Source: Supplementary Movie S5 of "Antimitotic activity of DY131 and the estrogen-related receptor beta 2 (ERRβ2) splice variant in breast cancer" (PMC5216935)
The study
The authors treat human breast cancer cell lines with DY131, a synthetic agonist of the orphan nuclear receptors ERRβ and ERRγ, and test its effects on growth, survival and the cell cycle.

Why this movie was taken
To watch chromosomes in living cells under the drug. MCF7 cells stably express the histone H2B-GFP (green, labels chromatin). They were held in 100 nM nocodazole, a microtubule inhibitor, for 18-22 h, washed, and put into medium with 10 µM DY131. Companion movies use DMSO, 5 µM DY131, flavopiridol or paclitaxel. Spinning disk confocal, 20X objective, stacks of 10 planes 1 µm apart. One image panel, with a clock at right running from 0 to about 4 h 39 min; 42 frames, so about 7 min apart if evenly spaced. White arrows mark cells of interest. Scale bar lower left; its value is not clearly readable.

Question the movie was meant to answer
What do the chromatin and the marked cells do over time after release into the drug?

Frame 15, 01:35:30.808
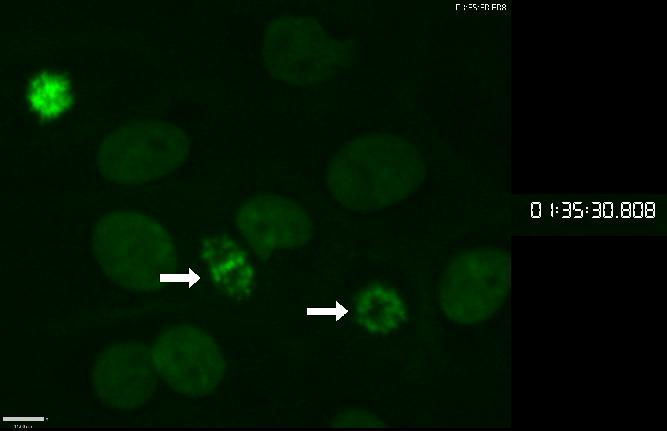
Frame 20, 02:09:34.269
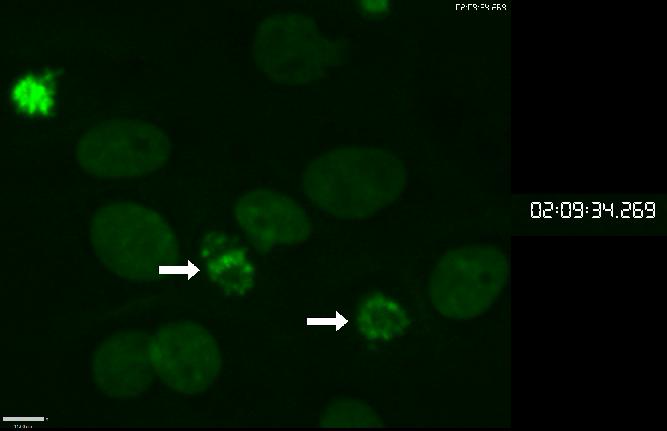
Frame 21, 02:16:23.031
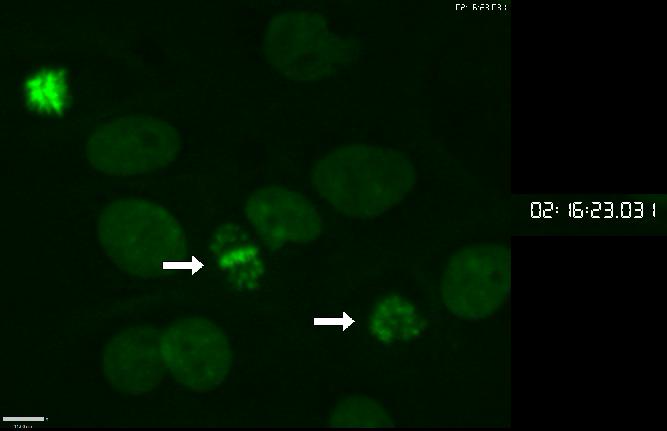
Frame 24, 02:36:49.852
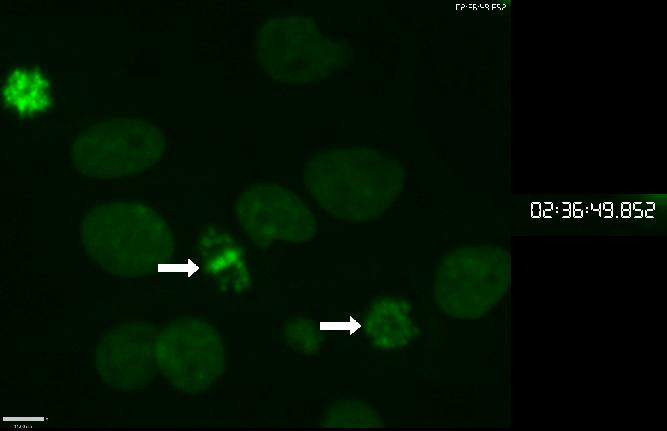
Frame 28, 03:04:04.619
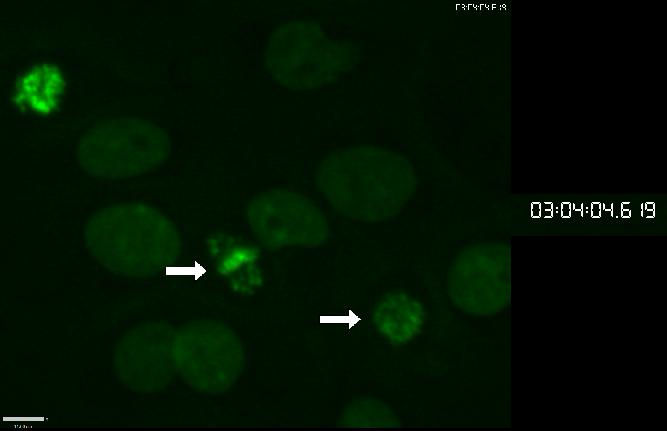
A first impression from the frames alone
A cell that enters mitosis only after washout still fails to align its chromosomes for over three hours. Seen: this nucleus passes through prophase, loses its smooth outline at about 01:22, becomes a compact cluster, and still has no lasting plate or anaphase at 04:39. Known: an unperturbed cell usually aligns its chromosomes and divides within about an hour, and the notes record a companion cell (filed as DMSO) doing so in about 48-61 min. Inference: this cell was not held in mitosis beforehand, so damage from a long mitotic arrest cannot explain the failure. Something in the medium probably disturbs spindle assembly or attachment directly. Residual nocodazole, or interphase damage from the 18-22 h exposure, is still possible. It is one cell, and the file-to-drug match is unconfirmed.

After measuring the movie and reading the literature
Cell entering mitosis after washout stalls under DY131
One breast cancer cell that entered division about 85 minutes into the recording, in medium with DY131, had not separated its chromosomes over three hours later, while the one matching cell in the control movie did so in about one hour.

What is missing comes first: no movie shows DY131 on cells never exposed to nocodazole, and none labels tubulin or centrosomes. Cause and mechanism are therefore untested here. What follows rests on one cell in DY131 and one in DMSO.

The first reader's observation holds. The unmarked bright nucleus at upper left is interphase when imaging starts, condenses over frames 9-12, and loses its envelope between frames 13 and 14, 82-89 min in. From then to the last frame its chromatin stays one mass: total GFP is not halved, area stays near 2,000 px and no daughter appears for 191-198 min. The cell touches the image edge in 13 of the last 19 frames, but the complete ones agree. Two details were missed. The chromatin is a dense ball for about an hour before opening into a hollow rosette. A straight bar of chromosomes forms at 04:05-04:19 beside a ring of unaligned ones, then disappears.

The most useful comparison is the DMSO movie. The lower marked cell was also interphase at the start and entered mitosis at 01:56-02:03. It formed a plate and divided at frame 27, 55-61 min after envelope breakdown. The first reader said a similar delay in DMSO late entrants would refute the idea; in the one such cell it did not occur. A cropped body at the top edge of that movie is unreadable and could hide a counterexample.

The interpretation is partly supported. A long mitotic arrest just beforehand is ruled out for this cell, and the drug medium is the likeliest cause. 'Directly' is not shown: the cell spent over 80 min in DY131 before entry. Extra centrosomes or polyploidy after 18-22 h of nocodazole remain possible, and slow nocodazole clearance suits the ball-then-rosette sequence. It may be a delay, not a lasting failure: the late panel of Fig 8A shows a bright bar at this position, cropped. Nor is the stall specific: 3 of 3 late entrants in the movie that resembles paclitaxel stay undivided. The flavopiridol and paclitaxel files are pixel-identical.

The biology is in the source paper. It reports the delay, says 35% of cells in 10 µM never reach anaphase, states that later-entering cells were included, and shows abnormal spindles in other lines. Separating late entrants from cells already mitotic is the only addition, and it rests on one cell. FQI1 is a precedent for a transcription-factor drug with a spindle effect. Interest is low.

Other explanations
1. Damage in interphase or earlier failed division in nocodazole (polyploidy, extra centrosomes): about 18%. For: rosette with off-centre bar fits more than two poles. Against: area 5521 px, but this is at the top end of single neighbours (3704-5521 px), which does not exclude polyploidy; H2B brightness cannot give ploidy. The DMSO late entrant is normal, one cell.
2. Residual nocodazole from a poorer wash in this well: about 15%. For: dense ball for about 1 h, then rosette and partial plate, looks like slow microtubule recovery; low nocodazole causes uncongressed chromosomes and arrest (PMC8657032). Against: two PBS washes; DMSO marked cells, 2 of 2, divide. Wells may differ, so not excluded.
3. Phototoxicity or cell-to-cell variation: about 6%. Same frame interval in DMSO, one late cell only.
4. Artefact (rotation, focus, cropping): about 1% for failure to divide. Total GFP is conserved; bar and ring appear in one view.

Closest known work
PMC5216935 (source, opened) is nearest: same drug, cells, movie and delay. Left as new: only the separation of one late entrant from cells already in mitosis.
PMC8657032 (opened, passages): 5 µM TH588 or 20-100 nM nocodazole gives uncongressed chromosomes and arrest over 6 h; similar appearance, different drug, and shows what residual nocodazole could do.
PMC9200292 (opened, passages): FQI1, aimed at a transcription factor, rapidly disrupts spindles and inhibits tubulin polymerisation in vitro; a different drug, a precedent for a direct effect.
PMC3208627 and PMC2719800 (search abstracts only, not opened): multipolar mitosis in tetraploid or cancer cells, relevant to rival 1.
Searches on DY131/ERRβ and mitosis found only the source paper as relevant.

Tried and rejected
Second late entrant in the main movie: none; small bright bodies at top (frames 17-20) and bottom (23-26, 29) come and go within a few frames and read as floating cells or debris. The 5 µM bottom-right mitotic cell is already condensed when it comes into view at the frame edge, entry time unknown. A bright body at the top edge of the DMSO movie is cropped and ambiguous; a delayed DMSO cell there cannot be ruled out, and it would count against the drug reading. The DMSO late entrant (55-61 min) is itself slower than the paper's 39 min mean. Ploidy from integrated GFP: uninformative. s002 versus s003: maximum pixel difference 0, so they cannot serve as two controls.

